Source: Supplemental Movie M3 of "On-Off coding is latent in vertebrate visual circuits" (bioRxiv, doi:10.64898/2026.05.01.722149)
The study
The authors use two-photon calcium imaging in living larval zebrafish (6-8 days post fertilisation), with drugs and mutants, to examine how visual neurons respond to light increments (On) and decrements (Off), and what inhibition contributes.

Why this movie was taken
It shows dendrites of retinal ganglion cells in the eye, labelled with the calcium indicator mGCaMP6f (islet2b:TrpR; tUAS:mGCaMP6f). Left, 'Ctrl'; right, 'GABA/Glycine block', a cocktail of gabazine, TPMPA and strychnine (against GABA-A, GABA-C and glycine receptors) injected into the eye. The stimulus is a white full-field light step; the square at the top left of each half shows it (presumably white = light on, black = light off). Recordings are averaged over stimulus repeats and played at 3x real time. The display is greyscale; its polarity is not stated, but darker pixels may mean higher signal. No clock or scale bar is visible.

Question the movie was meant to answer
How do ganglion cell dendrites respond to light onset and offset with inhibition intact and with it blocked?

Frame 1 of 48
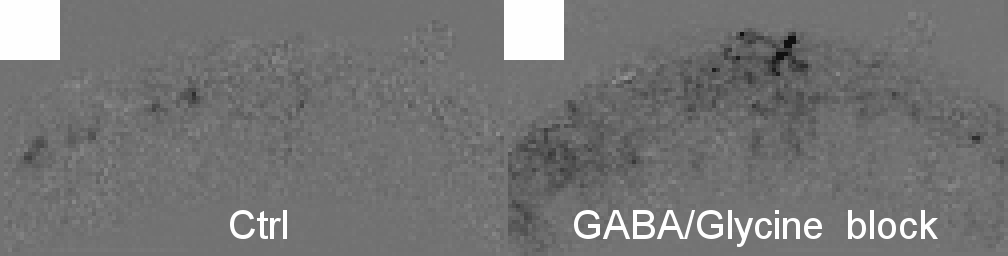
Retinal ganglion cells collect the eye's output through dendrites in the inner plexiform layer, seen here as a curved band. Photoreceptors drive On and Off bipolar cells, which release glutamate onto these dendrites when light rises or falls, respectively. Amacrine cells oppose that drive with GABA and glycine, acting on the dendrites and on bipolar terminals, where GABA-C receptors are prominent in other vertebrate retinas. Membrane-targeted GCaMP6f reports the resulting dendritic calcium. The cocktail removes these brakes, so the light step asks whether inhibition merely scales responses or also keeps On and Off signals apart.

Many dendrites sit below their usual calcium in this frame, so any response to the light, which is apparently on, has not yet built up. The display shows each spot's signal relative to its own typical (median) level over the stimulus cycle, with brighter meaning more calcium, so a dark patch is a responsive dendrite near rest rather than an active one. In control only a few small patches along one flank are low. Under block the deficit covers much of the band, densest at one flank and near the crest, where a short branched process, probably a dendrite, stands out. This already suggests that more dendrite takes part in the cycle without amacrine inhibition. Resting calcium itself cannot be compared, because each recording has its own reference.

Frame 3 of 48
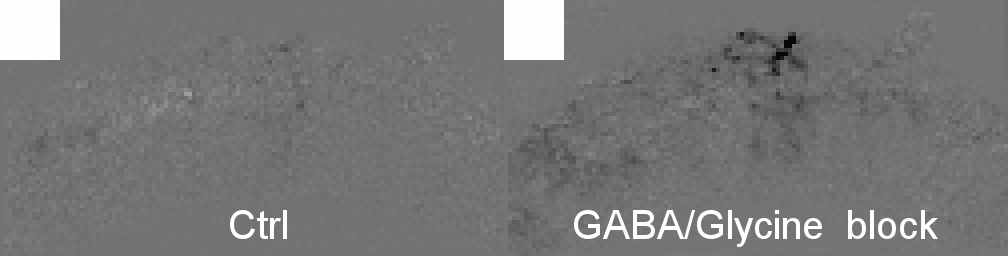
Ganglion cell dendrites are starting to respond to the light: calcium rises, and the dark patches lift toward their reference level. In control, the foci along one flank climb most of the way, two of them reaching or just passing it, with a faint brightening between them. Under block, the broad deficit along the same flank thins, and a focal spot on the opposite flank also recovers.

On bipolar cells beginning to release glutamate are the likeliest drive. Off dendrites losing input in the light would change the opposite way. The strongest foci reach reference at about the same frame in both conditions, so GABA and glycine receptors probably do not set when On excitation arrives.

The branched process at the crest does not join. Under block its tip sinks slightly further, and deeper patches below it barely move, so these sites either receive later input or none so far. Slight movement could add to the contrast of such a thin structure.

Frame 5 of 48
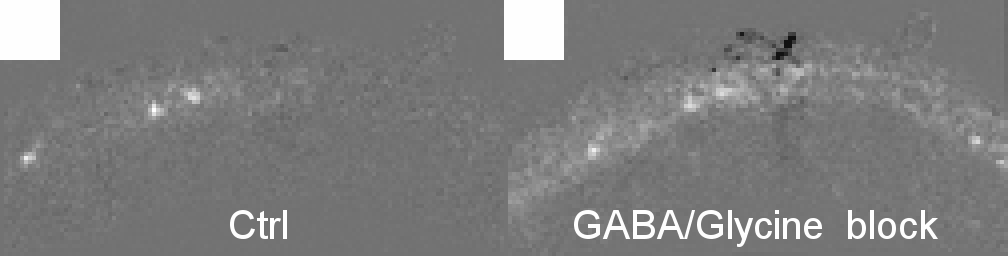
Ganglion cell dendrites are now mounting their On response: On bipolar cells release glutamate, and calcium rises in the dendrites. In control, signal builds at three compact spots on one flank, with only faint activity between them; under block it starts along one flank and the crest, then spreads along almost the whole band, thickening and reaching the opposite flank. The clearly active area is about six times larger under block.

The strongest foci reach half of their rise at frame 4 or 5 in both conditions, so inhibition changes how much dendrite responds far more than when it starts.

Amacrine inhibition therefore normally confines the light response to a few hot spots. Removing it, at bipolar terminals, dendrites or both, recruits many more dendrites, perhaps including Off strata, though light offset must test that. The branched process at the crest is still deep below reference and has only begun to recover at its tip, so its On input, if any, lags behind the rest of the band.

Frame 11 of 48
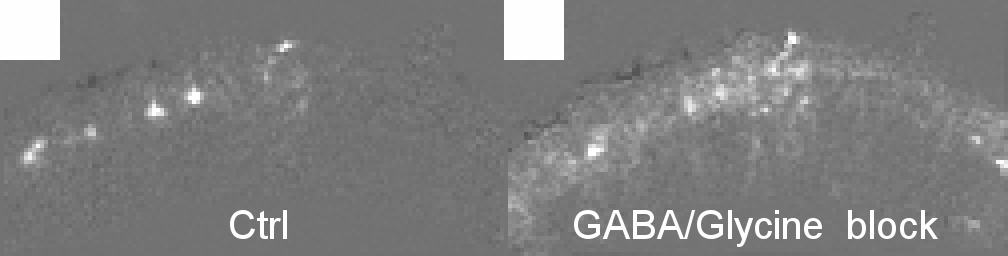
On dendrites reach their peak and begin to separate by how long they hold calcium. Under block, the diffuse signal peaks near frame 8 and has lost about a sixth of its rise, most clearly along a deeper line on the far flank, while discrete foci persist better. In control, the hot spots peak near frame 9 and have hardly declined, and another joins them. The decay under block does not need GABA or glycine receptors; bipolar vesicle depletion, glutamate receptor desensitisation or calcium clearance are candidates.

The hot spots and crest process of control have counterparts under block in the same order along the band, so both recordings probably show the same patch of retina, slightly compressed sideways after the drugs. Different labelling is then an unlikely reason for the wider response.

Faint radial streaks on the concave, ganglion-cell-layer side are clear only under block, suggesting calcium also reaches proximal dendrites or somata. The outer, probably Off, margin falls below reference in places in both conditions, fitting reduced Off bipolar release.

The crest process now responds, tip before shaft, two or three frames after the hot spots. A similar process in control is equally late, so inhibition probably does not cause the delay.

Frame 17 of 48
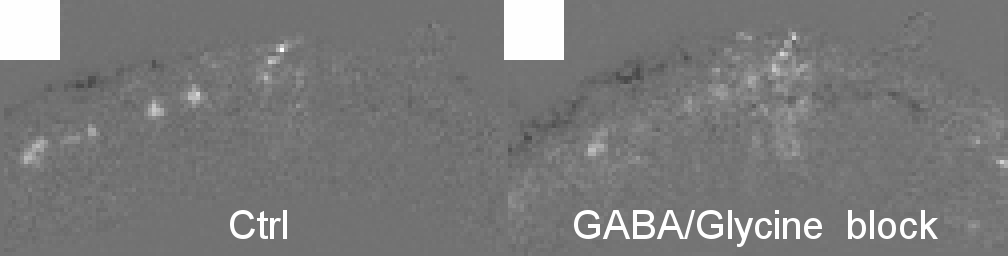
Ganglion cell dendrites are adapting to steady light, and the extra response released by the block proves the less durable part. Under block, the diffuse calcium sinks close to reference along both flanks, keeping about 40% of its rise, and most foci dim steadily. In control, the hot spots dim too but keep about 60% and stay distinct. Matched spots mostly lose calcium faster under block, so the difference is not only that the drugs recruit more transient dendrites. The steep loss without GABA or glycine receptor signalling again points to bipolar release running down or receptor desensitisation.

Below the crest under block, the proximal patch gains slightly at first, then outlasts much of the band. Slower clearance in thick proximal dendrites or somata could explain this.

The outer margin falls further below reference in both conditions, so suppression there probably needs only reduced glutamate from Off bipolar cells; fading On signal may also unmask it. Under block a second deficit emerges deeper in the far flank, perhaps another Off stratum, post-response undershoot or slight movement. Light offset should help separate these.

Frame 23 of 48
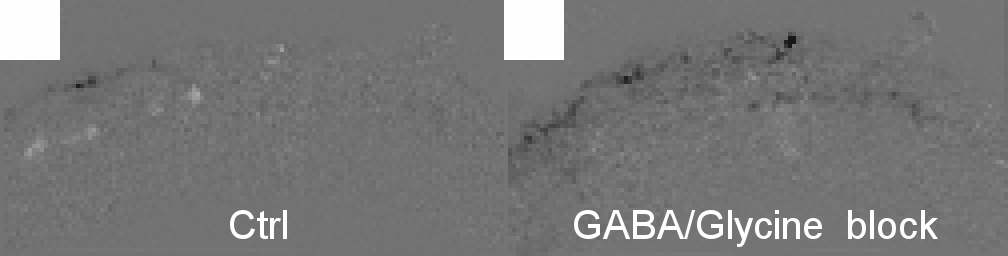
Under block, ganglion cell dendrites have now lost nearly all their extra On response while the light is still on, and many fall below reference. Control hot spots also fade, but most keep roughly 40% of their rise, against 13-24% at the matching spots under block. Amacrine inhibition thus seems to restrain the On response and also make what remains more sustained. In zebrafish bipolar terminals the same drug cocktail likewise makes responses larger and more transient (PMC7619013), so much of this could be inherited from bipolar release.

The crest process under block swings from excess to strong deficit, tip first and then along its shaft. Thin distal branches clear calcium quickly, though slight movement could contribute. It also began the movie in deficit, so it is returning to rest rather than being actively suppressed.

The outer margin is different. In control it stood just above reference when the response began and is now clearly below, so light does lower calcium there. Under block the deficit follows two layers, the outer margin and a deeper line now running from the far flank to beneath the crest, so dendritic stratification probably shapes it. The proximal patch fades last, as slower clearance would predict.

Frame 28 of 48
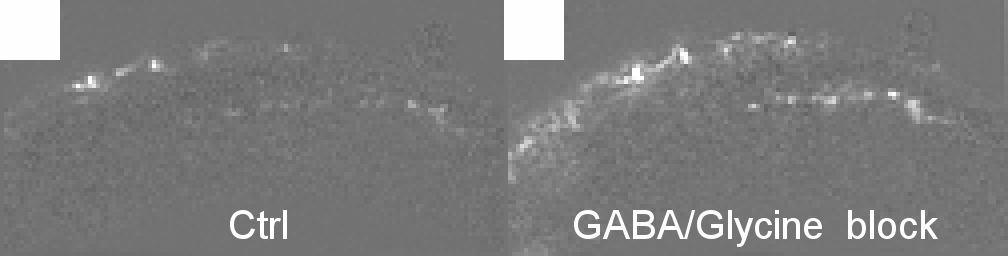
A second population of ganglion cell dendrites has begun its Off response. The indicator square is still white, but calcium rises abruptly from about frame 25 in both conditions, as a stimulus change would cause. An even light-dark cycle of 48 frames would switch there, as the square does in a companion movie of that length, so the square here is probably late. In control, the outer margin lights up as discrete foci, slightly ahead of a fainter, deeper line on the far flank, while the earlier hot spots vanish. Off bipolar cells releasing glutamate as On release stops would explain this exchange. A small Off focus also appears at the tip of the control crest process.

Under block, calcium rises along corresponding layers but more strongly and continuously, spreading below the outer margin on one flank. Amacrine inhibition therefore limits response strength and extent, while layering persists without it.

The strongest responses arise where calcium had been below reference, so those deficits mainly marked Off-responsive dendrites, not movement. Under block the deeper line and many crest sites had also brightened at light onset, so On and Off signals overlap there. The strongest outer foci of the near flank had hardly done so.

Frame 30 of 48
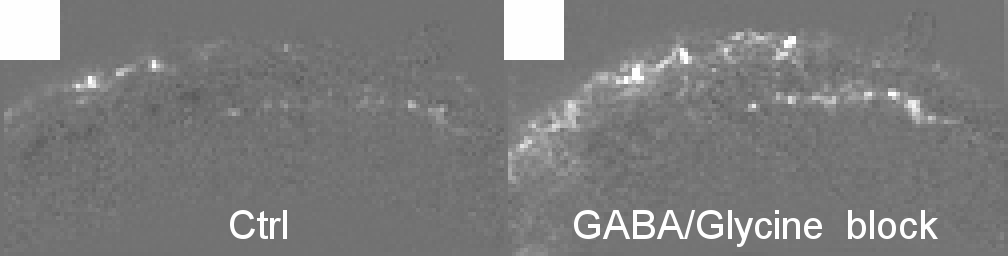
The Off response is now near plateau in control, and the outer margin under block lags it by no more than about a frame. Control foci along the outer margin and the fainter deeper line hold almost steady. Between these layers, patches of dendrite on the near flank sink slightly below reference. This is the mirror image of the light period: probably On dendrites falling toward rest as On bipolar cells cut glutamate release, with any contribution from amacrine inhibition untested.

Under block, calcium keeps rising mainly at the crest, where one focus intensifies and another appears just beneath it, along the shaft of the crest process, with a faint oblique trail running inward. In control the crest tip's small Off focus is already starting to fade, and its shaft shows none. Without inhibition this dendrite probably receives a stronger, longer Off drive that spreads along the branch, though slow indicator kinetics could contribute.

The deeper line changes little. At the strongest On foci under block, calcium rises slightly instead of falling, a hint of Off input there too or of blur from neighbouring Off dendrites. The gap between the layers otherwise stays mostly dark, so Off drive remains largely stratified without GABA or glycine receptors.

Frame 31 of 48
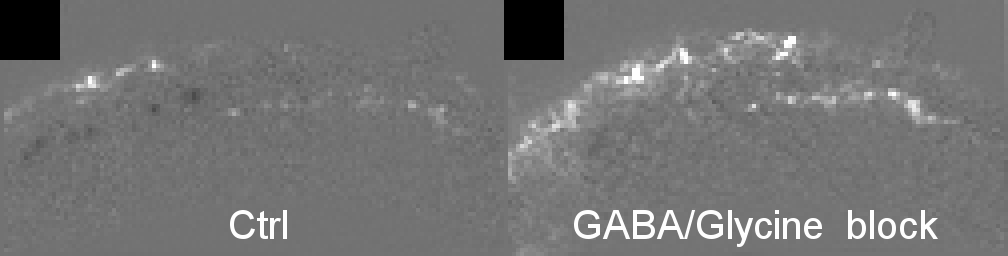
On dendrites in control are probably still settling toward rest while the Off response holds. Between the Off layers on the near flank, the faint dip in calcium deepens into a row of discrete patches, while the outer foci barely change. These patches lie where the On hot spots stood, so the most light-driven dendrites now fall furthest below their typical level. Falling On bipolar release and calcium clearance could produce this without active inhibition.

Under block, both Off layers stay strong and nearly steady, with only slight thinning of the diffuse signal inside the near flank and a weak deficit emerging there. Off bipolar drive therefore persists, and On dendrites may be falling there too, without GABA or glycine receptor signalling.

The indicator turns black only now, yet no new calcium rise appears, and the Off response began about six frames earlier. The square also turns black at frame 31 in a longer, 60-frame companion movie, where that is the midpoint, so its timing was probably carried over. If so, the light here went off near frame 25, and the Off response follows offset as promptly as the On response follows onset.

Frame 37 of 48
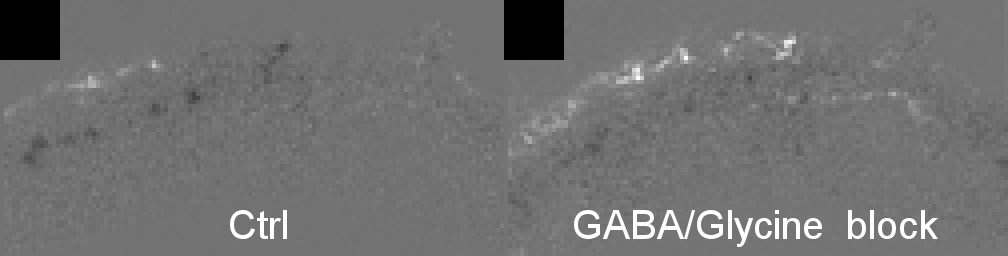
The Off response is now adapting in steady darkness, and the two Off layers do so at different rates. In control, the deeper layer fades almost entirely, while outer-margin foci dim but remain. Under block, the deeper layer shrinks to a faint line and the near flank loses calcium steadily, yet the strongest outer foci persist. Strength does not explain the difference: among sites of similar amplitude, the deeper layer keeps about a quarter to a third of its rise and the outer layer close to half, in both conditions.

This difference in kinetics therefore does not require GABA or glycine receptors; different bipolar inputs could set it. Unlike the On response, the outer Off response decays about equally fast with and without inhibition. In zebrafish Off bipolar terminals, sustained transmission does depend on GABAergic crossover inhibition (PMC4848346), so the ganglion cell signal may average over terminal types, or the calcium indicator may hide faster changes.

Between these layers, On dendrites keep falling. In control, most dark patches deepen and an oblique process near the crest joins them, the one that brightened during light. Under block, the deficit becomes a broad, weak band, matching the wider recruitment during light. Falling glutamate and slow calcium clearance, without active inhibition, could suffice.

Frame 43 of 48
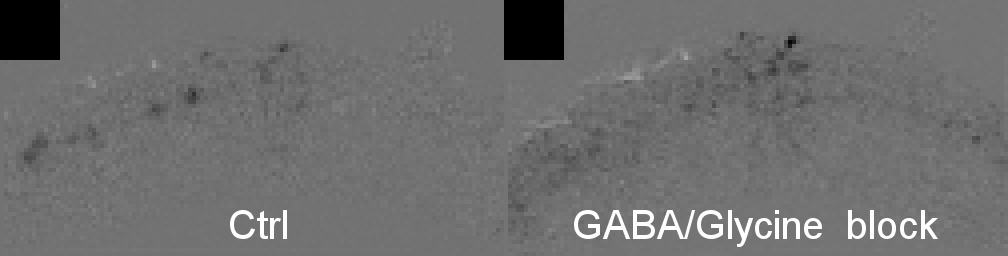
Without GABA and glycine receptor signalling, the Off response now collapses, and ganglion cell dendrites settle toward dark rest. Under block, the deeper layer disappears first, and outer foci shrink to faint remnants on the near flank, where slight movement may contribute. Control loses most of its weaker outer foci, while its dark On patches change little.

The crest process falls furthest: under block its tip passes from a still-bright Off signal to the deepest deficit. It brightened in light too, and its two responses were of similar size, making it an On-Off responder under block. The matching process in control, probably the same dendrite, responded strongly to light but gave only a small, brief Off focus at its tip and none along its shaft. Inhibition thus seems to reduce and confine its Off input rather than abolish it. A separate Off dendrite touching the tip is not excluded.

The broad deficit along the near flank and crest resembles the opening frame, so both probably show near-resting calcium against a reference that includes responses. Reduced bipolar release plus calcium clearance could explain this.

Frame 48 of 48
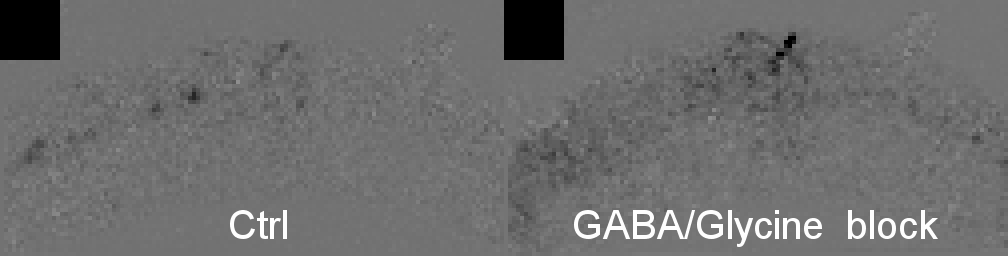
Ganglion cell dendrites have now returned to dark rest, closing the cycle. Under block, the last outer Off foci disappear and a weak deficit covers the band; the control's outer foci also vanish. The block pattern again resembles the opening frame, and the control pattern does so more loosely, as expected of a repeat-averaged cycle. In On dendrites this is near-resting calcium. Outer Off dendrites end near their reference and had been lower late in light, so darkness is not their lowest state.

Most control On patches stay level, but the strongest still deepens slightly, so it may not have reached baseline.

Under block, the crest process keeps falling: the deficit starts at its tip and fills in along its shaft, the same order as late in light. Faster clearance in a thin distal branch could explain this, although stimulus-locked movement is not excluded. The last frame is grainier, so isolated specks carry little weight.

Across the cycle, removing inhibition enlarged and spread both responses, made the On response decay faster, and made On and Off signals overlap at the crest and in the deeper layer. The main Off layers and response decay persisted, so excitatory input probably shapes both.

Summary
Retinal ganglion cell dendrites take glutamate from On and Off bipolar cells, while amacrine cells release GABA and glycine onto those dendrites and the bipolar terminals. Here mGCaMP6f reports dendritic calcium, with brighter meaning more, relative to each spot's median over the cycle. Times are frame numbers because no clock is shown.

Frame 1 is near rest for On dendrites. By frame 5 they respond: a few hot spots in control, nearly the whole band under block. The broad signal peaks near frame 8 and decays through frame 23. From about frame 25 Off dendrites respond in the outer margin and in a deeper layer on the far flank, more strongly and continuously under block, while control On hot spots fall below reference. Off signal fades, the deeper layer first, and by frame 48 the block pattern resembles frame 1 again, control more loosely.

The square turns black only at frame 31, after the Off response. It does so in a 60-frame companion movie too, whereas a 48-frame one switches at frame 25, so the light here probably went off near frame 25. Temporal smoothing also limits latencies.

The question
With inhibition intact, light onset raises calcium in a few compact dendritic sites (frame 11), and offset raises it mainly in separate outer and deeper layers (frame 28). With inhibition blocked, both responses cover roughly six times more area (peaks near frames 8 and 30). The On response also decays faster, whereas the outer Off decay hardly changes.

Segregation weakens. In control only about 2-5% of the Off-responding area also responds to light onset; under block about 40-70% does, depending on threshold. The strongest outer foci on the near flank stay almost purely Off, and the Off layers remain clear.

The movie answers clearly for the overall pattern and partly for mechanism. Both recordings probably show the same retinal patch, so labelling is an unlikely cause. Overlap at this resolution could still come from neighbouring On and Off dendrites. The eye-wide drugs cannot separate bipolar-terminal from dendritic inhibition or identify the receptor, and each recording has its own reference. In zebrafish, the same cocktail makes bipolar terminals larger and more transient responders and unmasks On-Off terminals (PMC7619013), so part of the effect is probably presynaptic.

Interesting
1. The crest process responds about equally to light onset and offset under block (frames 11, 31). Its control counterpart responds strongly to onset, with only a small Off focus at its tip (frame 28). Inhibition may reduce and confine its Off input. Confidence is moderate, since a second dendrite may touch the tip. Test: image one sparsely labelled cell before and after the drugs, with a calcium-insensitive marker.

2. The deeper Off layer fades before the outer one in both conditions, even among sites of similar amplitude (frames 31-43). Distinct bipolar inputs may set transient and sustained Off strata without GABA or glycine receptors. Confidence in the difference is high, in the cause moderate. Test: image glutamate with iGluSnFR in both layers.

3. Matched On hot spots keep mostly about 40% of their rise late in light in control but 13-24% under block (frame 23). Unrestrained bipolar terminals may deplete their vesicles, or inhibition may normally sustain release. Confidence in the faster decay is high, in the cause low. Test: image bipolar glutamate release and terminal calcium under block, varying step duration and the interval between steps.

